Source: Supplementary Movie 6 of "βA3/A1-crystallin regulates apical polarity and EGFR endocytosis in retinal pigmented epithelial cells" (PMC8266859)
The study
The authors use mice lacking Cryba1, the gene for βA3/A1-crystallin, only in the RPE (Cryba1 cKO), and culture the RPE as flatmounts still attached to choroid and sclera. They examine the apical surface, EGF receptor signalling and clathrin-mediated endocytosis.

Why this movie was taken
It films clathrin together with FNBP1, a protein involved in the fission of clathrin-coated pits, in live RPE from a 2-month-old Cryba1 cKO mouse; Movie 5 is the floxed control. Adenoviruses supplied clathrin light chain A (CLTA, shown green; a tag made fluorescent by an added dye), mCherry-FNBP1 (red) and LifeAct-TagGFP2 for F-actin (not listed among the displayed colours). The tissue was serum-starved, given EGF, and gently pressed apical side down on the coverslip for TIRF, which shows only signal close to the glass. Single panel, one image every 400 ms for 200 s; no printed clock or scale bar.

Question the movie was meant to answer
How do the clathrin and FNBP1 signals at the apical membrane behave over time, and how do their positions relate to each other?

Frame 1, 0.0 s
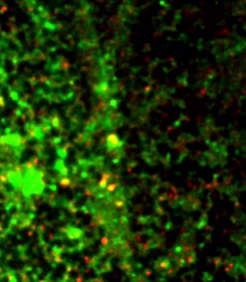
The apical membrane of a living RPE cell sheet, the face that normally meets the photoreceptors, is being watched as it takes up cargo through clathrin. In other cells, ligand-bound EGF receptors gather in pits coated by clathrin triskelions. FNBP1, a curvature-binding F-BAR protein also called FBP17, is thought to act at the pit neck with dynamin and N-WASP-driven actin. In fibroblasts its recruitment starts before scission but peaks after it, and about half of scission events leave the parent coat in place [PMC3062526]. This RPE lacks βA3/A1-crystallin and has been given EGF after starvation; the movie tests whether clathrin and FNBP1 still meet and turn over normally.

At this first time point, clathrin occupies a fine mesh, many small puncta and a few patches far larger than their neighbours, which are probably plaques, clustered pits or clathrin-bearing endosomes near the membrane. One elongated patch beside the largest is already divided into two lobes. FNBP1 forms smaller spots over a diffuse haze. About a quarter of the FNBP1 spots sit on a clathrin spot, roughly five times what chance placement would give, so the overlap is real but partial. The largest patch shows FNBP1 mainly along its edge, though its intense clathrin signal could mask more. One side of the field is dimmer in clathrin, perhaps because the uneven apical surface lies farther from the glass or expression is lower. A single frame cannot tell stalled pits from active ones.

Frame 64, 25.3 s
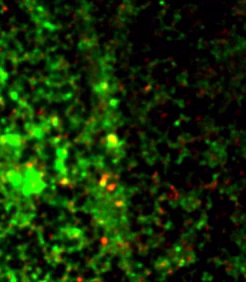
Clathrin leaves one FNBP1-rich site while FNBP1 stays. In the cluster, the spot beside the elongated one loses about 40% of its clathrin in these 25 s, against about 14% for the whole field, yet its FNBP1 stays bright. Clathrin and FNBP1 therefore need not arrive or leave together. Partial uncoating beneath a stable FNBP1 assembly would explain this; 25 s is still within a normal pit's lifetime, so it does not show stalled fission. The strongly double-labelled spot and the elongated spot keep both proteins, and the largest clathrin patch holds its place.

The elongated clathrin patch changes form: its upper lobe broadens and its waist fills over the interval, so that the two lobes are close to joining. Its coat is probably being rearranged or added to, since bleaching would only have dimmed it. A clathrin punctum beside the largest patch shrinks and dims by about a quarter, which could be coat loss, an aborted pit, or membrane leaving the TIRF zone. FNBP1 falls by about 30% across the field, smoothly and without a jump, as bleaching would produce. FNBP1 evidently can reach clathrin sites in this mutant; whether it completes fission there remains open.

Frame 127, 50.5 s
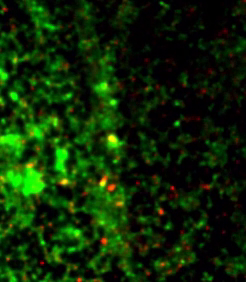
Clathrin and FNBP1 now split into two populations, one long-lived and one turning over in seconds. The largest clathrin patch, the bright double-labelled site and the main FNBP1-rich spots have all held position for 50 s. A productive clathrin structure can last longer than that, so duration alone does not show arrest. FNBP1 held continuously at the same sites is harder to read: they may be plaques, tethered endosomes or pits held near fission, and overexpressed FNBP1 could also form stable clusters.

Around them, two small clathrin puncta beside the largest patch fade, mostly between about 25 and 40 s, without an obvious FNBP1 burst, which fits abortive pits or passing coated vesicles. FNBP1 also leaves one of two sites at the upper edge of the largest patch by about 50 s, while the other keeps it. A separate clathrin patch lying against the largest one shrinks and begins to split, so not all large coats are stable. Elsewhere, FNBP1 strengthens at a faint site from about 26 s and is still there at the end, with little clathrin. The elongated patch has become one continuous body, its former waist filled. In the FNBP1 cluster, the elongated spot keeps its clathrin-rich and FNBP1-rich ends side by side while its FNBP1 part narrows. Recruitment therefore continues in the mutant, but none of the long-lived FNBP1 sites clears.

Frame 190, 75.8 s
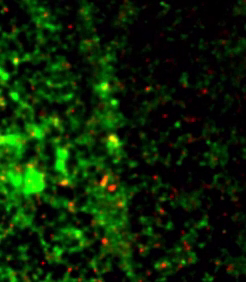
One mixed site now changes its makeup: the elongated spot in the FNBP1 cluster loses its clathrin-rich end over roughly 58–78 s, leaving FNBP1 dominant along its length. Clathrin therefore seems to leave without the whole site disappearing. Partial uncoating would explain this. FNBP1 left behind is not by itself abnormal, because in fibroblasts its recruitment peaks after scission [PMC3062526], but here FNBP1 was present throughout instead of arriving. Its FNBP1-rich neighbour stays put.

The bright double-labelled site holds its FNBP1 while its clathrin just begins to dim from about 60 s; both signals are close to the display limit, so modest changes could be hidden. The elongated clathrin patch narrows again at its middle, restoring two lobes after the earlier joining, which suggests a cluster of coats rearranging rather than one pit budding. The patch lying against the largest one has shrunk to less than half its starting area, partly from bleaching. A weak FNBP1 spot shows inside the largest patch near 75 s, so FNBP1 is not confined to its margin. The largest patch itself persists past 75 s, still within the range of productive coats in fibroblasts, where the first scission comes on average about 100 s after a coat appears [PMC3062526]. Smaller FNBP1 spots still flicker, so exchange continues, but without the control none of this can be assigned to crystallin loss.

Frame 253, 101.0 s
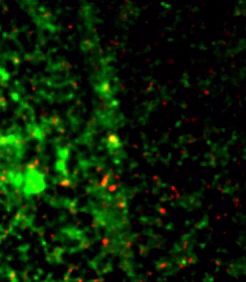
FNBP1 keeps reaching the apical membrane, often briefly, while the large clathrin structures stay put. Beside a clathrin patch above the largest one, an FNBP1 spot appears at about 91 s, peaks near 98 s and has largely faded by 101 s. This is the clearest transient of the interval. The neighbouring clathrin does not disappear with it, so no vesicle release is evident, although in other cells a vesicle can leave without its parent coat vanishing. At the upper edge of the largest patch, FNBP1 returns at about 93 s to a site it had left near 50 s and remains to the end of the interval, consistent with repeated recruitment to curved membrane at a plaque's margin. A smaller mixed site below loses about half its FNBP1 between about 86 and 98 s while its clathrin holds, so FNBP1 can leave before the coat does.

The two-lobed clathrin patch thins further at its waist, and its upper lobe begins to shrink from about 90 s without a sustained FNBP1 signal there, while the lower lobe keeps its size. The FNBP1 cluster persists past 100 s, and the bright double-labelled site keeps strong FNBP1. FNBP1 exchange evidently continues around stable coats; stalled fission and long-lived plaques remain indistinguishable.

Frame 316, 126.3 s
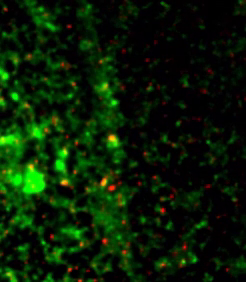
FNBP1 now gathers at the upper lobe of the two-lobed clathrin patch, after that lobe has begun to lose clathrin. FNBP1 shows a brief spot at about 104–106 s, is weak at 109 s, and holds from about 113 s to the end, brightest near 120 s. The lobe's shrinkage continues from before 101 s to about 116 s and then stops while FNBP1 stays high. The lower lobe dims little beyond the general loss, so bleaching alone is unlikely. FNBP1 has visited this lobe more briefly before, so this is its longest stay, not its first. A peak following clathrin loss resembles the averaged course around scission in fibroblasts [PMC3062526], where the parent coat often survives. Release of a vesicle from part of a plaque is therefore possible, but partial uncoating or remodelling would look the same without a cargo or scission reporter.

In the FNBP1 cluster, the elongated spot regains clathrin at its lower end from about 103 s, with a dip near 122 s, while FNBP1 at its upper end fades. The earlier clathrin loss was therefore reversible, which favours exchange at a persistent site. Its FNBP1-rich neighbour and the largest clathrin patch have now lasted over two minutes, which fits plaques or tethered endosomes. FNBP1 keeps its place on that patch's upper edge, and a weaker spot appears inside the patch near 125 s.

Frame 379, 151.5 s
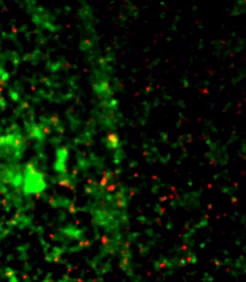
The two-lobed clathrin patch rebuilds its upper lobe instead of releasing it for good. FNBP1 there weakens from about 130 s, flickers, and is nearly gone by about 145 s, while clathrin in that lobe reaches its smallest extent. From about 146 s clathrin then brightens and spreads, and by 151 s the two lobes have joined into one rod, the waist almost filled within about 5 s. This is the second such joining, and it runs against the general dimming, so clathrin was added, redistributed or brought closer to the glass. The sequence of coat loss, FNBP1 stay and coat return fits remodelling at a plaque; a vesicle could also have left unseen before clathrin reassembled at the same spot.

Beside the clathrin patch above the largest one, FNBP1 is back where it flared at 98 s and now stays through most of the interval, so that site is used repeatedly. In the FNBP1 cluster, the elongated spot loses clathrin again and is FNBP1-dominated by about 147 s, a second swing that supports reversible exchange. Its neighbour, the double-labelled site and the largest patch, with FNBP1 still at its upper edge, have now persisted for 150 s, although the double-labelled site has lost part of its clathrin. FNBP1 evidently can leave some of these sites without the coat dispersing.

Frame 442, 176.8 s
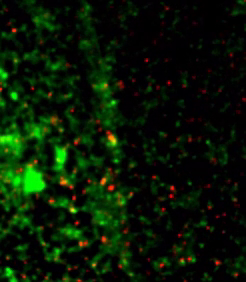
The rod-shaped clathrin patch remodels again, this time from its lower end, and FNBP1 gathers beside the loss. The lower lobe shrinks from about 153 s and is much reduced by 170–177 s, while the upper part first expands and then stays bright, so clathrin may be redistributing along the rod. FNBP1 is faint in the rod's middle, just above the shrinking end, from about 158 s and clearly strengthens there from about 172 s; another spot is strongest at the upper corner near 168 s and then flickers. As at the upper lobe earlier, FNBP1 strengthens after most of the local clathrin has gone. That order would suit a vesicle leaving part of a plaque, because FNBP1 peaks after scission in fibroblasts [PMC3062526], but coat exchange or movement out of the TIRF zone is not excluded.

A smaller elongated patch below gathers clathrin into a punctum at one end from about 164 to 174 s, then dims, without clear FNBP1 recruitment. This may be an abortive coat or a passing vesicle. Nearby, a persistent FNBP1 site gains clathrin twice, briefly near 160 s and more strongly from about 171 s, so the usual clathrin-first order is not followed there.

FNBP1 at the upper edge of the largest patch drops by over a third at about 173 s without leaving, and the double-labelled site briefly shows a second FNBP1 focus near 168 s. These sites and the FNBP1 cluster persist as assemblies whose contents keep changing.

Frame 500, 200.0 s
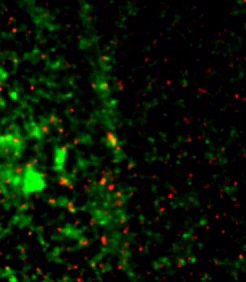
A persistent FNBP1 site below the largest patch now loses the clathrin it had gained by 172 s. Its clathrin punctum stays bright until about 188 s and then dims quickly as a second FNBP1 spot strengthens just above it, dominating by about 192 s. By 200 s, both proteins remain, with FNBP1 above a small clathrin remnant. Clathrin gain, clathrin loss and an FNBP1 rise in that order are what fission at part of a coat could produce, but the site does not clear and carried FNBP1 from the start, so partial coat exchange fits equally well.

In the rod-shaped patch, FNBP1 in the middle peaks at about 180–184 s, next to the lower end at its most reduced, and fluctuates there to the end while more stays at the upper corner. The lower end then recovers only slightly. The mixed site just below gains FNBP1 from about 180 to 192 s, then weakens, with no lasting loss of the structure. The double-labelled site now carries two FNBP1 foci along an elongated body, with much of its clathrin signal gone.

The largest patch, the double-labelled site and the FNBP1 cluster persist through all 200 s, while smaller FNBP1 spots still turn over. FNBP1 recruitment thus continues in the mutant, often at coat edges, but no followed site clearly completes fission; since about half of scission events in fibroblasts leave the coat visible [PMC3062526], release cannot be excluded either. Plaques, tethered endosomes, overexpression or stalled pits could explain the persistence; only the control could link it to crystallin loss.

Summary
RPE cells take up apical cargo partly through clathrin-coated pits. In fibroblasts, FNBP1 (FBP17) is recruited around scission, peaks after it, and about half of scission events leave the parent coat visible [PMC3062526]. In this βA3/A1-crystallin-deficient RPE after EGF, clathrin occupied a fine mesh, small puncta and several large patches. The largest patch, a double-labelled site and an FNBP1-rich cluster kept their positions from 0 to 200 s, long but not outside the range of productive coats in fibroblasts (median 189 s in that study). Around them, FNBP1 continued to exchange: one spot beside a clathrin patch flared between about 91 and 101 s and later returned to the same site. Persistent sites were also remodelled. One elongated clathrin patch began as two lobes, joined by about 30 s, and formed a waist again by 76 s. Its upper lobe shrank from about 90 to 116 s, with FNBP1 strongest just afterwards (113–130 s), then refilled from 146 s; its lower end shrank from 153 s, and FNBP1 strengthened beside it from 172 s. Another large patch, lying against the largest, shrank to a small remnant, so not every large coat was stable. Reversible coat exchange at plaques or tethered endosomes probably explains much of this, with vesicle release from part of a coat also possible. The mean clathrin signal fell smoothly by about 60% and FNBP1 by about 70%, mostly bleaching, so only changes that outpaced or reversed this trend are read as biology.

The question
The movie answers this partly. Clathrin is mostly persistent in large structures and more changeable in small puncta; FNBP1 forms both stable and brief spots. Their positions overlap only in part: about 25% of FNBP1 spots lie on a clathrin spot at the start and about 10% at the end, against 3–5% by chance. They coincide at the double-labelled site throughout, lie side by side or at edges elsewhere, and many spots hold mainly one protein. Averaged over some 400 tracked clathrin losses, FNBP1 did not rise beforehand, and no followed site clearly shows clathrin growth, an FNBP1 burst and joint loss. Fission failure is not established: TIRF shows no cargo or scission, and overexpression may stabilise assemblies. In the floxed control field, about 15% of the initial clathrin spots were also tracked through all 200 s, as here, and long-lived clathrin there also often carried FNBP1. The control lacked the very large, bright clathrin patches seen here. One field per genotype, with different label brightness, cannot assign that difference to crystallin loss.

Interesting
1. FNBP1 favours the edges of large clathrin patches (0–200 s) but also appears, more weakly and intermittently, inside them (about 25–60, 75 and 125 s in the largest patch; 172–200 s in the rod). In other cells, branched actin lines the perimeter of flat coats [PMC9576739] and pits at plaques need N-WASP [PMC5511353], so FNBP1 may mark budding sites. Confidence is moderate, since intense clathrin could mask central FNBP1. Single-channel super-resolution or correlative electron microscopy would test this.

2. Clathrin falls and returns at fixed sites, in the rod and in the elongated spot of the FNBP1 cluster (about 58–151 s), and at both ends of the rod FNBP1 was strongest after much of the local clathrin had gone. This suggests local coat exchange or repeated budding from one site. Confidence in the order is fairly high for these two events, in the cause low; FRAP, with a pH-sensitive cargo reporter of scission, could separate them. EGF enlarges flat clathrin lattices at the adherent surface of cultured cells within 5–30 min [PMC8850434], so the stimulus or contact with the glass could itself favour plaques.

3. Some FNBP1 spots contain little clathrin, including one below the cluster that persists for 200 s. FNBP1 primes clathrin-independent, endophilin-dependent uptake in other cells, although those endophilin patches last only 5–15 s [PMC7319585]; actin-linked or overexpression clusters are equally possible. Confidence is low. Endogenous tagging, endophilin and F-actin co-imaging, and Cdc42 inhibition would test this.

